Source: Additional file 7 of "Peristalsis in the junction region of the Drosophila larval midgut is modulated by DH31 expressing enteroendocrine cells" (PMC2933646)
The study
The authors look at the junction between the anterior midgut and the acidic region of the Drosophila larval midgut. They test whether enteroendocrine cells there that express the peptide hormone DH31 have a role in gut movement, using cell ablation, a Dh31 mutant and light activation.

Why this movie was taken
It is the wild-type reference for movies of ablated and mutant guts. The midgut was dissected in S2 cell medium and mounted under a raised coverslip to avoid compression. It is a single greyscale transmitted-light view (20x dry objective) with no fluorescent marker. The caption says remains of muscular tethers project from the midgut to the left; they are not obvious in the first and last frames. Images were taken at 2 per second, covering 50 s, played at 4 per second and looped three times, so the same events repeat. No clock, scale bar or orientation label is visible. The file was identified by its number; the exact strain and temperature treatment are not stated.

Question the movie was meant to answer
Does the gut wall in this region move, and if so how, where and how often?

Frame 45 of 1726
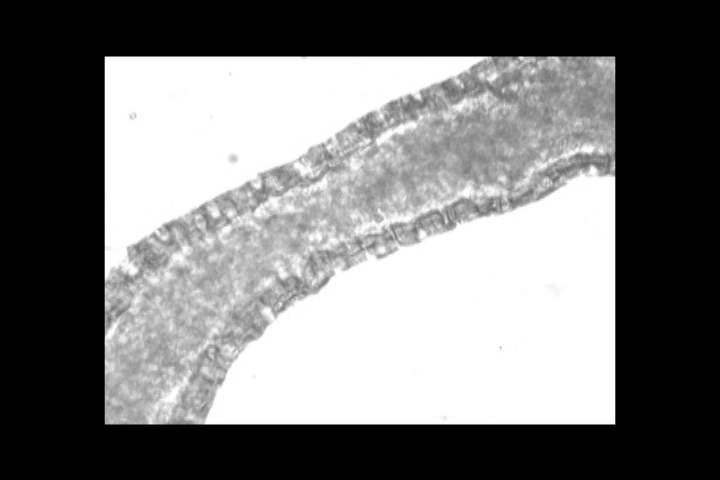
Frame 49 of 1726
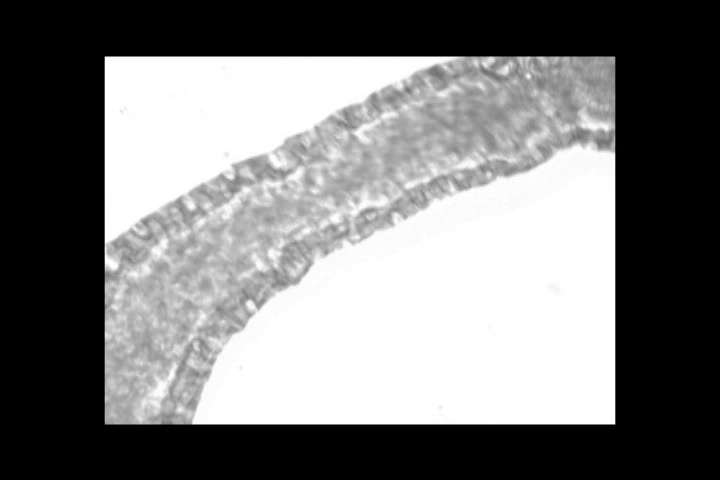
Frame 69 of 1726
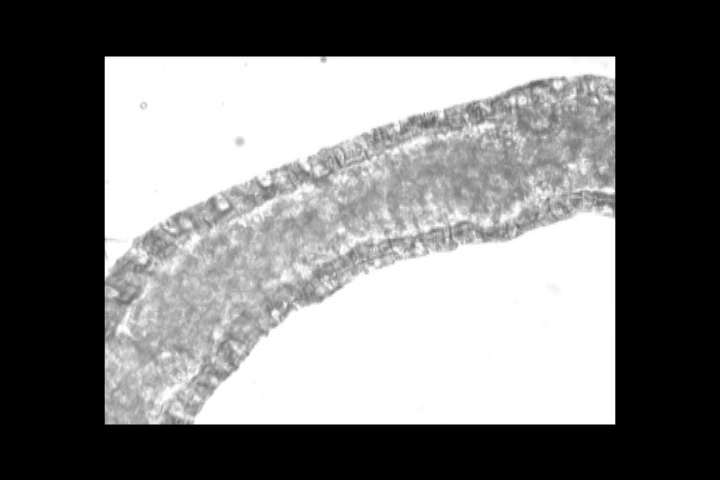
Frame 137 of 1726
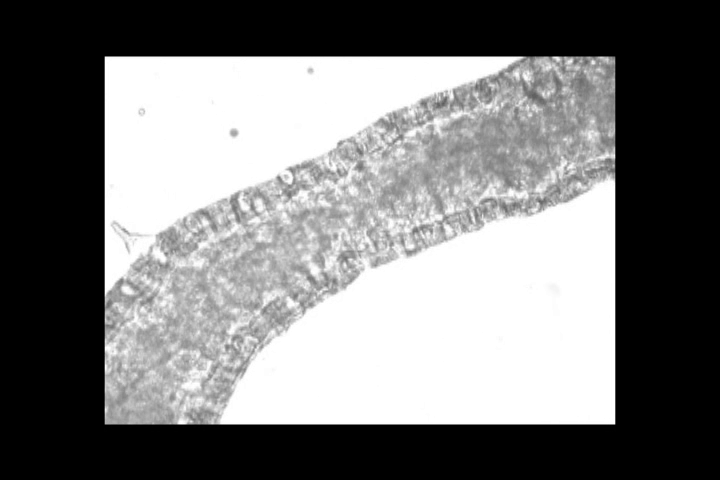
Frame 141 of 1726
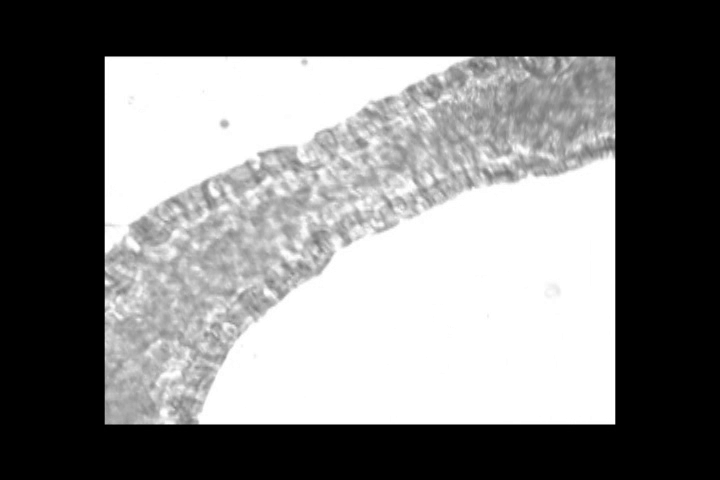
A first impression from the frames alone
Short squeeze repeatedly runs from the bend and stops at the same mid-segment place. In five sequences (around frames 34-49, 135-141, 237-251, 347-367 and 422-439) the narrowing appears near the bend and then at mid-segment. It faces the same concave step and goes no farther, while marked wall cells move little or the opposite way. A contraction that always ends after about one tube width suggests a local excitation site with limited spread, or a tissue boundary that stops it. The background asks only whether and where the gut moves, so a fixed stopping place is new information. Local twitches firing in a fixed order would look the same.

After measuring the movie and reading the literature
Gut squeeze shows no fixed mid-segment stop
In one fly larva's gut, a ring of narrowing ran along the tube in five of six events, and each time the tube beyond the supposed stopping place also narrowed within about one image, as far as the camera could see.

The first reader saw a short squeeze that begins at the bend and always dies about one tube width later. The first half is right. I removed the loops, outlined the gut, measured its width and followed wall-cell texture so that width could be read at the same tissue in each image. In five of six events a narrowing appears near the bend, often with slight widening ahead, and advances 40-80 px per image to mid-segment. That is a travelling contraction, about one tube width per second on the caption's timing.

The second half fails. About one image after the front reaches mid-segment, the visible tube beyond is narrowed too, in five of those five cycles. In cycles 1, 4 and 5 this needs no tracking: width at fixed positions beyond mid-segment drops 9-13%, at all three outline thresholds. Cycles 2 and 3 rest on the upper-wall track alone, at -12.7 and -11.7% against quiet variation under 1%. Tracking has limits: in cycle 5 the far landmarks collapsed and are discarded, and one ghosted frame in cycle 3 reads the opposite sign on the lower wall.

The wall is not still. Upper-wall cells at mid-segment travel 72-97 px toward the bend in all five cycles. This jerk crops the far part, so where the movement finally ends cannot be said.

Why did it look like a stop? Several stills caught the front at mid-segment, and narrowing is deepest there, near a resting waist and a cleft between wall cells. The place is real as one of strongest narrowing. It is not a barrier to all narrowing.

What is untested is the cause. The far part thins fast and almost evenly while some wall segments lengthen. It could be a fast contraction or a passive pull. An active ring that ends at the waist, with the rest pulled thin, is not excluded without a muscle reporter. The sixth event may run toward the bend, but is poorly tracked.

The ablated and mutant movies, one gut each, show no such narrowing. The paper already reports six peristaltic contractions here and proposes a valve at the bend. Later work puts a barrier to bacteria at that curve, and reports strong waves in Dh31 mutants.

Conclusion, for one gut: known peristalsis; the fixed stop is an artefact of still selection and field of view. Direction along the animal is unknown.

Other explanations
1) Active ring ends at a fixed tissue boundary and the rest is passive. FOR: deepest narrowing at s = 220-240; fast uniform change beyond. AGAINST: narrowing beyond in 5/5. Needs a calcium reporter; not excluded. About 25%. A strict stop with nothing narrowing beyond: about 5%.
2) Passive thinning by a longitudinal pull (overlaps with 1). FOR: lower-wall segments beyond s = 240 lengthen 10-40% at frame 373 and one by about 50% at frame 52 (quiet SD 3-5%); motion streaks lie in that half. AGAINST: stretch is patchy, some segments shorten (-10%), and landmark error rises in blurred images. About 45% as main cause of the far narrowing.
3) Independent local twitches in a fixed order. AGAINST: same order and similar steps in 5/5. Not separable in principle without a muscle signal. About 7%.
4) Roll or focus. Focus does change apparent width (frames about 106-118, excluded); roll cannot easily give an ordered 12-20% change (inference). About 3-5%.
5) Loops and splices: one sequence looped (88/91 match 664/667); only the first loop was used. Frames 202, 250 and 370 are codec blends.

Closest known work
Nearest: PMC2933646 itself (passages opened): the same movie, already described as peristalsis, with a valve-like narrowing at the bend; what it leaves out, as far as I read, is a propagation map.
PMC11584180 (passages opened): larval Dh31/TrpA1 cells and TARM attachments mark where pathogenic bacteria are held, supporting a valve at the curve; also reports strong contraction waves in Dh31-KG09001 mutant guts, unlike the quiet S9 movie. About content retention, not a wave ending mid-segment.
PMC6138423 (passages opened): adult gut; describes peristalsis as a circular contraction wave with longitudinal relaxation and lengthening, like the lengthening seen here.
PMC8874353 (passages opened): chick embryo kymographs map zones where waves originate; different animal, not end points.
PMC5900429 (abstract only): diameter mapping in general.
Left as new: only a propagation description in one gut; no new phenomenon is established.

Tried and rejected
First pass assumed 8 file frames per image and took 72 images; frames 46, 367 and 574 proved to be separate images, so the analysis was redone on every change among the kept frames; every third frame is decoded and images last about 5.8 frames, so few should be missed. Lab-frame maps alone are insufficient because tissue moves half a tube width. A single-reference alignment was replaced. Rejected values: far landmarks at frame 433 (and suspect ones at 376 and 439), upper wall beyond s = 300 at frame 436, lower wall in frames 139-148, frame 445 near the bend. The earlier draft counted frame 433 and s = 400-420 as front positions; both are withdrawn. A lab-frame check at several thresholds was not run for cycles 2 and 3. No scale bar, so no micrometres.

